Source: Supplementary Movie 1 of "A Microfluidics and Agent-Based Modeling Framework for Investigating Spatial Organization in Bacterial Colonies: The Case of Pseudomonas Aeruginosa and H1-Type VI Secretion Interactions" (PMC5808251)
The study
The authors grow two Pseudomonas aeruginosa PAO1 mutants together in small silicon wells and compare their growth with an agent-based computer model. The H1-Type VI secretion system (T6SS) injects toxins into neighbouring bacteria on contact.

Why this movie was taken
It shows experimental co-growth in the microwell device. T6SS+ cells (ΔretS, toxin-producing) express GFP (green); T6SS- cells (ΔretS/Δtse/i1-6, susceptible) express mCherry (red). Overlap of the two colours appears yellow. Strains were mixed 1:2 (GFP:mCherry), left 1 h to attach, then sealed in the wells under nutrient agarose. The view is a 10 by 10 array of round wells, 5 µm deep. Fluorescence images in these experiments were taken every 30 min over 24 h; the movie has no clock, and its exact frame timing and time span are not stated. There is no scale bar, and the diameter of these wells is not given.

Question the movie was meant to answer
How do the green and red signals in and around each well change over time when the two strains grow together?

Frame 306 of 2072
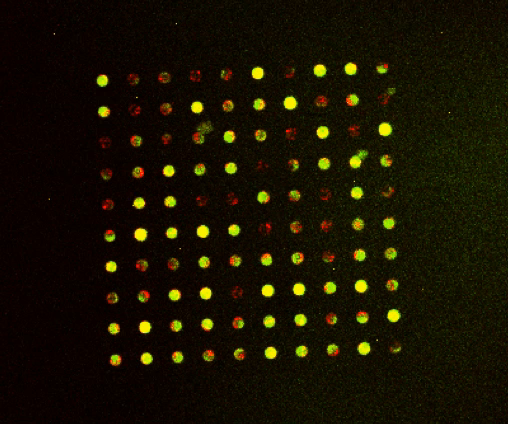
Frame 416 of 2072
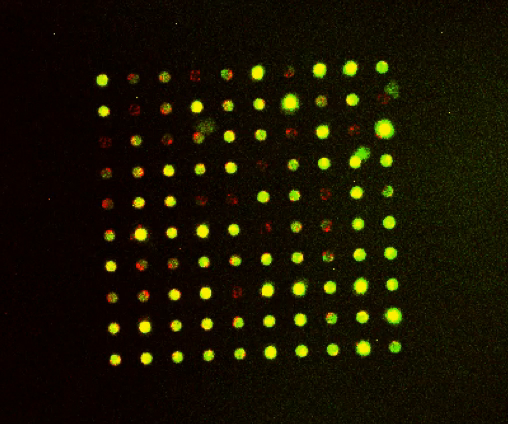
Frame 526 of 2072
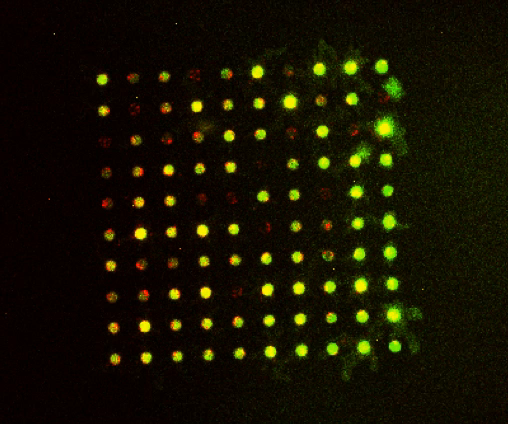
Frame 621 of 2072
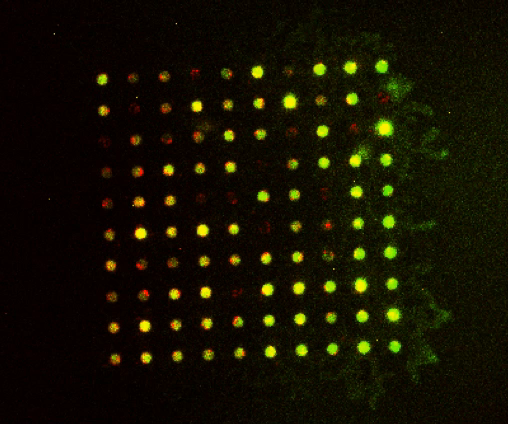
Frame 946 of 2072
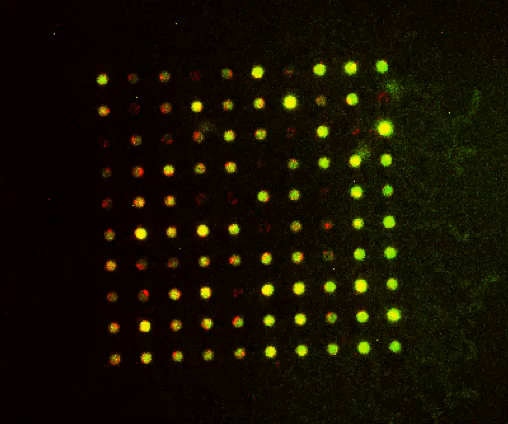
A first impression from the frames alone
Escaped attackers travel as hollow loops and detached arcs with dark ground behind them. GFP is concentrated at the finger outlines and tips. By 709–759 it forms arcs and scattered wisps about three well spacings from the array, while the ground nearer the wells darkens. A growing colony would leave a dense interior. A moving band with an emptied interior resembles known chemotactic bands or twitching rafts, but cells pinned at the moving edge of a liquid film would look similar. The mechanism is inference.

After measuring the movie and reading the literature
Escaping bacteria advance as bright fingers, leaving faint trails
In this one movie, green bacteria that overflow their wells advance as bright branching fingers under the gel, and the ground they pass dims about three-fold without going empty, which resembles the pilus-driven "rafts and trails" already described for this species, although the movie cannot test the mechanism.

The mechanism cannot be tested here: there is no mutant, bead control, brightfield or second experimental movie. What follows is one array in one movie.

Once wells fill, bacteria spill onto the flat surface between silicon and nutrient agarose. The first reader saw hollow loops and arcs with dark ground behind. The travelling front is real; the emptiness is not.

The file is a scrubbed stack of about 19 stills shown forward and backward. I averaged repeats and used forward order. No fingers lie beyond the array at stills 449-481. They then branch outward at about half a well pitch per still; five of five sectors advanced through still 697, and three of five at the last still, when two lost their detectable tip.

Ground brightens as a finger arrives and dims after it passes. Of 46 newly reached tiles, 46 were dimmer two stills later and 40 had at least halved, yet all 46 stayed above their pre-arrival level. Pixels held out from selection give the same curve (31.4, 16.2, 9.8), and fresh fronts stay bright. Forward and reverse captures agree, so this is not ghosting.

Ground behind is brighter than ground ahead in 13 of 13, 14 of 14 and 12 of 13 row bands at stills 665, 697 and 733. Former tracks outshine adjacent unvisited ground in 42 of 51 blocks at the last still, against 23-30 of 51 before arrival. Six small holes were found; none lasted as a ring, four had been brighter, two were merely enclosed.

Against a tidy story: I withdraw the claim that total signal is conserved, because it ranges from 67k to 129k at the last still with background scaling. Cells moving on, spreading out or losing GFP are therefore not separated by mass balance, though corrected well green fell only 22% over the same period. Red accompanies the fingers at about 0.4 of green, so 'attackers only' is unproven.

Twitching expansion is the best inference, about 60%: dense rafts followed by a sparse trail lattice are described for P. aeruginosa at agar-solid interfaces. A spreading film remains possible, and ΔretS is reported to twitch poorly.

The source paper states the escape three times, citing this movie, and links it to GFP decay. All seven figures and Supplementary Figure 1 are opened; none shows the surface outside wells. New is only the setting and a crude profile. Imaging a pilA mutant and beads at cell resolution would settle it.

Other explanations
1) Cells carried or pinned by a spreading liquid film or opening gap (about 20%). For: breakout from several wells over few stills, late diffuse signal. Against: separate branching fingers and tracks that stay brighter (42 of 51 blocks); not decisive without brightfield or beads.
2) Swimming, swarming or a chemotactic band in a thin film (about 10%). For: bright front, dimmer interior. Against: narrow branches with persistent tracks rather than a smooth band (inference).
3) Growth-only spread with later GFP loss by bleaching, low oxygen or lysis (about 8%). For: conserved total signal cannot be claimed, and background-corrected well green also falls 22% from still 449 to 733 (32% uncorrected). Against: trails lose about 60-70% in two stills while fresh fronts still read 19-25.
4) Display or compression artefact (<2%). Against: forward and reverse captures agree.
Strain identity: red follows the fingers at 0.35-0.44 of green, below most wells (median 0.74-0.88, minimum 0.40-0.53): crosstalk or a minority of red cells. On old trails red/green is 0.29 at still 617 (161 px), lower than the front's 0.39, but 0.45-0.51 later, higher than the front's 0.39-0.42; no clear trend. 'Attackers only' is not shown.

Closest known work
NEAREST: PMC5253354 (opened): P. aeruginosa twitching between nutrient medium and an abiotic surface, rafts at the leading edge and a lattice-like trail network behind (citing Semmler 1999, Gloag 2013). Same: species, type of interface, dense leaders and sparse trails. Left as new: only the setting (ΔretS-background T6SS mix overflowing microwells) and a crude green profile.
PMC4355966 (opened): time-lapse of the same rafts and trails, absent in pilA mutant. Differs: no microwells or T6SS.
PMC10281587 (opened): expanding macrocolony edge exclusively piliated cells; ΔretS twitching significantly impaired. Differs: macrocolony, no well escape.
PMC4859483 (passages opened): parent platform; cells reported trapped in wells and background cells typically non-motile. Differs: no escaping fingers in passages read.
PMC11868832 (opened): wild-type colony edges rough, pilus mutants smooth. Differs: geometry.
PMC6321873 (passages opened): genetics of twitching expansion; no density profile in passages read.
Timm 2017, the methods paper, was searched for and not found.

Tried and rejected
Compression ghosting (forward/reverse agree). Drift (at most 0.8 px). Illumination change as cause of dimming (scaled and pre-arrival controls). Selection bias in the dimming curve (held-out pixels agree). Emptied ground (46 of 46 tiles stay above pre-arrival). Persistent hollow loops (0 of 6 holes lasted). WITHDRAWN: my earlier claim that total signal is conserved, which depends on background scaling. Left-side escape not judged: green there is about 1 grey level with 52% of pixels below 1, so faint fingers could be clipped. No speed in µm/h: no scale or clock.

